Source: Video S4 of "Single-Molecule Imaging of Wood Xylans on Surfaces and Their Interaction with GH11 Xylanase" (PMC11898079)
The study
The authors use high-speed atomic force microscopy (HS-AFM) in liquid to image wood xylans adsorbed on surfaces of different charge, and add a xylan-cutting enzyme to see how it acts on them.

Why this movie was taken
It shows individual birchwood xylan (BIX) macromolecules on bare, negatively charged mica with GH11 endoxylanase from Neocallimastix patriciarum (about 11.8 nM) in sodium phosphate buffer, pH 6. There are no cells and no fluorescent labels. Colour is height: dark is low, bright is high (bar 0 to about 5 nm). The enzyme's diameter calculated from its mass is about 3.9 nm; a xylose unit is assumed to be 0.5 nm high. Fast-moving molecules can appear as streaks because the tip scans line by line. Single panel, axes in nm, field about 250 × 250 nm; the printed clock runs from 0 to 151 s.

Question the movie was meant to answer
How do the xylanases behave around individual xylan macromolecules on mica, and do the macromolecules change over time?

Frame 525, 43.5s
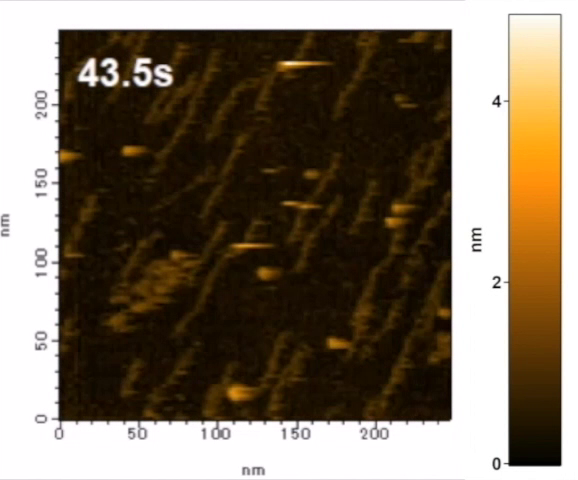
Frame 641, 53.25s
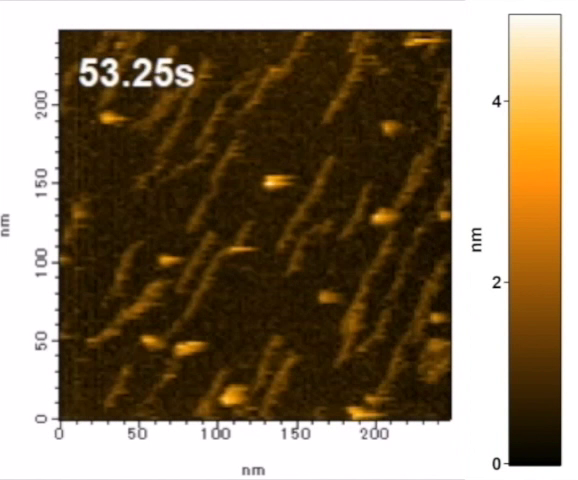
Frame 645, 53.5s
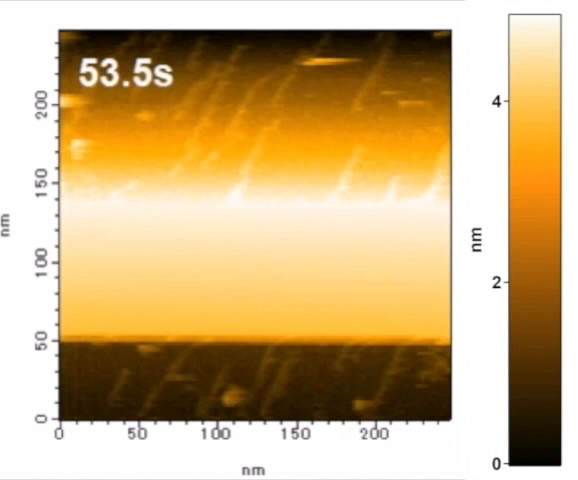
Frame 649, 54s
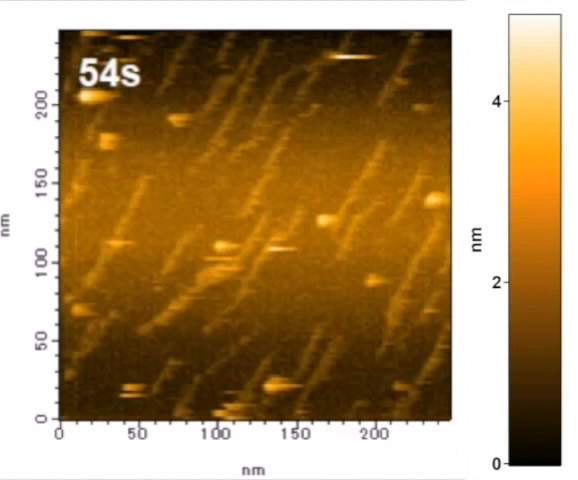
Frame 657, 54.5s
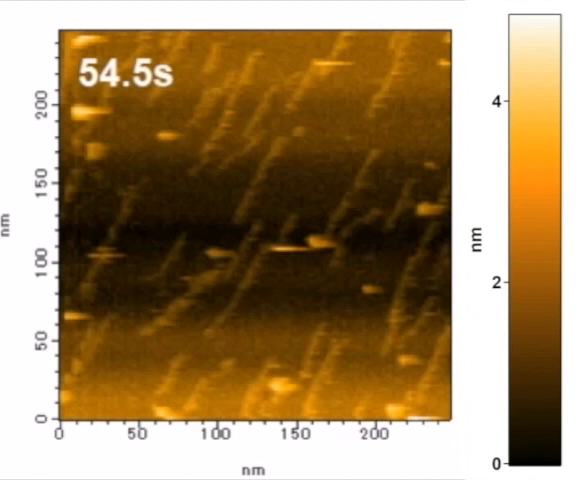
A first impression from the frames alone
A xylanase-sized body occupies one groove between two xylans for roughly 80 s without removing either chain. Seen on the contact sheets: a tall body sits between the short xylan and its longer neighbour from about 41 s, keeps this place through the shift at 53.5 s, and is still there near 121 s. It is not obvious there by 129 s. The short xylan is present throughout at roughly similar length. Established: GH11 enzymes normally turn over soluble xylan far faster than this dwell. Inference: the groove may hold the protein without feeding a chain into its cleft, or several molecules may exchange at one favoured site. It is a longer, chain-flanked case than most dwells singled out in the notes.

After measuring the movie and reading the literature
Enzyme-sized particle parks beside a vanishing xylan strand
In this movie one enzyme-sized particle sits almost still for about 65 seconds between two xylans, no longer than similar particles sit on bare surface, and, contrary to the first report, a strand of the longer xylan disappears before the particle leaves; what caused the loss is untested.

The first reader saw a xylanase-sized body rest between a short and a longer xylan for about 80 s and leave both chains in place. The dwell is real; the second part is wrong for the longer chain. What caused its change is untested: there is no inactive-enzyme movie, and the enzyme-free movies could not be scored for chain loss.

After converting colour to height and removing drift, the body is clear. It arrives near the short chain at about 25 s, wanders, locks at about 52 s, stays until about 118 s, and departs at 121-125.7 s. From 55 to 121 s it is within 9 nm of the site in 188 of 192 usable frames and just outside in the other four. Jitter while pinned is about 2 nm. Molecules taking turns are not needed, though an exchange faster than 0.33 s sampling cannot be excluded.

The groove does not look special. Three bodies stay at least 59.7, at least 41.7 and 24.7 s on mica 13-30 nm from any masked chain, and dwell does not differ overall between contact and bare positions (46 and 194 tracks, p = 0.54). The comparison is rough: the chain mask missed the very bundle at this site. Bodies also stay 27 s on xylan-free mica and 29 s in the beechwood movie. Surface pinning is the simplest account, although the paper calls adsorption to mica weak.

The short chain keeps its length, 37.9 then 37.4 nm. The longer one has nearly twice a single chain's cross-section until about 102 s, so it is probably two strands. Its upper part then drops to one-strand size, leaving a thin separate strand that runs to the body, present at 117.0 s and gone at 117.3 s while reference chains are unchanged. The body then becomes loose. But its jitter had risen earlier, and it lingered about 4 s after the strand vanished, so a bond between them is an inference from one event.

Peeling by the scanning tip is more likely than cutting: no cut is seen, and the first loss lies away from the body. The tangled aggregate lost at 60-66 s also had a body at its edge, but that body outlasted it by some 17 s. No comparable loss was seen in the beechwood movie.

The paper reports neither dwell nor strand loss and says chains stayed intact. Static stays of about 89 s are known for the cellulase Cel7A. The dwell is a new case of a known kind; the lost strand is the part worth following.

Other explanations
1. Groove-specific binding with no chain lost (first reader). For: short chain intact (1 of 1), position flanked. Against: 3 comparable bare-mica stays; one strand of the other chain is lost. 0.1.
2. Several molecules exchanging at one site. For: sampling is 0.33 s and a faster swap would be hidden; other bodies pass at 117-123 s. Against: no vacancy in 192 frames, nearly constant position. 0.15.
3. Tip-driven peeling or desorption of a loosely held strand, body a bystander. For: the paper says the tip probably moves segments; the strand lay beside another chain and separated before it vanished. Against: most other chains persist to 151 s. Not tested without enzyme. 0.6 for the loss.
4. Stepwise cleavage by the held enzyme. For: enzyme present, loss in two steps, body at the strand end. Against: no cut seen within the strand; the first loss is at the upper part, away from the body. No inactive-enzyme test. 0.15.
5. Registration, cropping or display artefact. Against: reference chains keep their cross-section; single frames show the strand before and not after. 0.05.
6. Non-enzyme contaminant. Height is compatible with the paper's 3.2 nm after smoothing; identity unproved.

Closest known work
PMC8390518 (opened), the nearest: single-molecule tracking of the cellulase TrCel7A finds most molecules bound statically to cellulose, characteristic time 89 s, then leaving without detectable movement. Same: long static stay of a glycosidase at a polysaccharide. Different: exo-acting enzyme with a binding module, crystalline cellulose, fluorescence, chain not seen. PMC11898079 (source, opened): same system; moving enzymes and intact chains, no dwell or strand loss. PMC9442579 (opened by keyword only, no match; abstract: transient endo/exo-cellulase clusters by real-time AFM). PMC4931465 (not opened; abstract: HS-AFM of collagenase moving on fibrils). Five searches gave no other HS-AFM study of xylanase on single xylan chains. Left as new: this one dwell seen together with the chain, and the loss of one strand, cause untested.

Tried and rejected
Chained phase correlation failed at 645 and 697-721 and was replaced by template matching with a separate wide search; frame 721 still registers poorly (0.31). The dwell-versus-distance test is weakened by an incomplete chain mask. Exchange from height flicker rejected: height follows frame contrast. Step-fit times at rows 48-58 and 70-80 judged unreliable; rows 60-68 and the per-frame strand trace are used. S1 registration broke down halfway; S2 looks stable only by eye. The lost/gained map also flags label, bodies and field edges, including a 107-px loss near the right edge at (153,202) that I did not resolve. Full-rate frames were not available: one file frame in four was decoded.

